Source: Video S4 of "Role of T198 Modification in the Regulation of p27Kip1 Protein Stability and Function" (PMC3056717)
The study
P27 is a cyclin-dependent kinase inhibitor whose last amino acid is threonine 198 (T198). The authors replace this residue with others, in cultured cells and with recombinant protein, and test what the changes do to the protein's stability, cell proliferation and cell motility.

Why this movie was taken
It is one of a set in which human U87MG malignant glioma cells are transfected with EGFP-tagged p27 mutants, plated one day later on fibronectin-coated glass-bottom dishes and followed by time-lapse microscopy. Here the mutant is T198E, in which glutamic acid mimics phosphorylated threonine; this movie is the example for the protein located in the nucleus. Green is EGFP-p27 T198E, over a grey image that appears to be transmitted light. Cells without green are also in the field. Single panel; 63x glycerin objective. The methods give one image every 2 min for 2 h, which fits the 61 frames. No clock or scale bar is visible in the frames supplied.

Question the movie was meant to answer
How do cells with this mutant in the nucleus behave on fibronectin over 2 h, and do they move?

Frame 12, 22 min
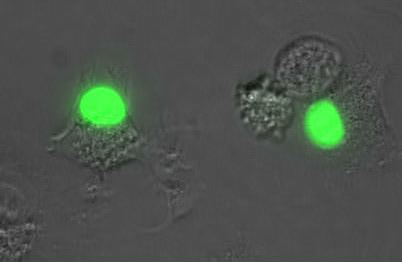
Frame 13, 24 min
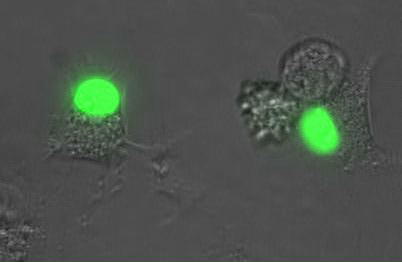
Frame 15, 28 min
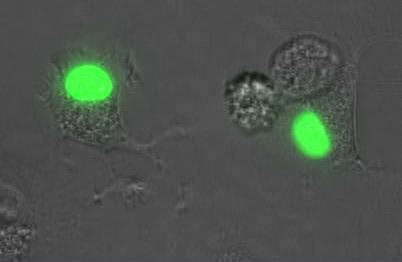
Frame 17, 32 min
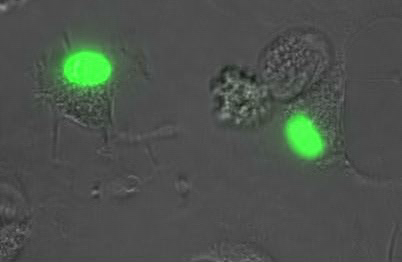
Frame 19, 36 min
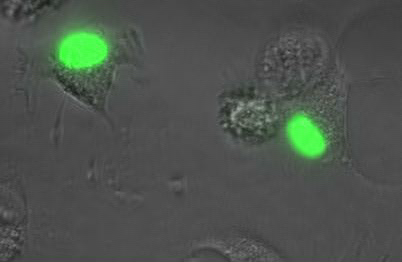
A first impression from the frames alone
The cell migrates nucleus-first, with the organelle mass as a tapered tail. From 22 to about 72 min the nucleus mostly lies on the leading or lateral side. The granular organelles form the trailing wedge, and retraction fibres come off that wedge. In many crawling fibroblast-like and glial cells the centrosome and organelles usually lie ahead of the nucleus; a leading nucleus with a rear organelle tail is more typical of amoeboid or confined migration. The other EGFP cell does the opposite at 110 to 120 min, moving toward its own granular cytoplasm. The notes record the nucleus leading but do not treat it as an unusual polarity. It could be a mode switch in these cells, a result of mutant expression, or simply a reversal in which the old front became the tail. The centrosome is not visible, so the axis is inferred from granules.

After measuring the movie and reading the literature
A glioma cell briefly crawls with nucleus leading
After reversing direction, one glioma cell crawled for about 16 to 20 minutes with its nucleus near the front and its grainy cytoplasm behind; a cell carrying a different p27 mutant does this too, and earlier work found the centrosome slightly more often behind the nucleus in this cell line.

Two tests that this finding needs cannot be run here: no movie labels the centrosome or Golgi, and none shows cells with EGFP alone. Untransfected cells are present, but I could not place their nuclei reliably. Cause is therefore inferred.

The nucleus-first episode is real but shorter than described. In cell A a granular wedge is sharply visible beside the bright nucleus. I compared nuclear travel with the granule-to-nucleus axis. From 8 to 14 min the granules lead in 4 of 4 frames (134-175°). The cell then reverses, and from 20 to 36 min the nucleus leads in 9 of 9 frames (10-36°). Next it turns right with the wedge beside or slightly ahead of the nucleus (80-126° at 42-56 min). Over the claimed window the nucleus leads in 8 of 19 measurable frames, and the granules are slightly ahead in 6. After about 62 min the image edge cuts the nucleus, so the claim to 72 min rests on the eye. Drift does not explain the fast phase. Faint ruffles lie ahead of and beside the nucleus, so it is not the very edge.

The simplest meaning is the first reader's last one: the cell reversed and its former front became its tail. One of one full reversal in cell A shows that order. All three measurable green cells, two T198E and one T198V, show nucleus-first spells and other arrangements, although the second T198E cell's axis is partly imposed by its mask. Evidence against a simple lag is that the wedge did not swing behind during 16 min of rightward travel.

A link to T198E is not supported, since the one measurable T198V cell in Video S2 also moves nucleus-first. A general p27 effect remains open. An amoeboid switch is unlikely, given the retraction fibres and no visible leading bleb, but was not tested.

In the passages searched and in Fig. 6 and Fig. S5, the source paper does not report the nucleus-organelle axis. The nearest opened paper, PMC3972233, followed centrosomes in U87 cells on fibronectin. They were behind the nucleus 63±6% of the time on narrow patterns and in 58±10% of frames on uniform fibronectin, a small bias. On patterns the nucleus usually turned first, with a centrosome lag of 7±5 min. Our episode lasted at least 16 min, but granules are not a centrosome and this is one event. What is left as new is a single example with a visible granular tail, so I score it low.

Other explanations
1. Amoeboid mode switch (about 5%). For: forward nucleus and rear organelles occur in fast amoeboid cells. Against: retraction fibres, ruffles and drawn-out tails, no leading bleb seen. Contractility and adhesion were not tested.
2. Effect specific to T198E (about 3%). For: seen in T198E. Against: 1 of 1 measurable T198V cell does it. A general effect of p27 expression is not excluded; the needed control is missing.
3. Contact with the rounded neighbour steers the cell (about 10%, rightward turn only). For: the turn at 38-42 min coincides with the touch, one event. Against, as a cause of nucleus-first movement: that began about 18 min earlier.
4. Drift or crop artefact (about 2% for 20-36 min). Against: a check. The part after 62 min is limited by the crop.
The rest is left undecided, including a nucleus-organelle axis that is simply unrelated to direction.

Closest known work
Nearest: PMC3972233 (opened, passages). Same: U87 cells on fibronectin, centrosome more often behind the nucleus (63±6% of the time on patterns; 58±10% of frames on uniform fibronectin, a bias the authors call small), and the nucleus turns before the centrosome on patterns. Differs: labelled centrosome, no p27, and no granular wedge in the passages read. Left as new: only one p27-mutant example with a visible granular tail, lasting longer than the reported lag.
PMC9179490 (opened, passages): Dictyostelium keep the centrosome behind the nucleus; it says slow mesenchymal cells usually have it in front.
PMC7593626 (opened, passages): myoblasts, centrosome reoriented to the front; the conventional contrast.
PMC12307229 (not opened; abstract opening): leukocytes with a forward nucleus.

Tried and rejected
Texture masks without a side cut-off merged the wedge with the touching rounded cell, so a cut-off was added. A first S2 mask merged neighbouring cells and was replaced by a corridor mask, which still leaves granules on both sides of the nucleus. Template matching on soft debris and on the camera dust mark failed in several frames. Untransfected cells in S3 and S4 were viewed as possible controls, but their nuclei could not be placed reliably, so the first reader's refuting test (how often untransfected cells go nucleus-first) was not run.

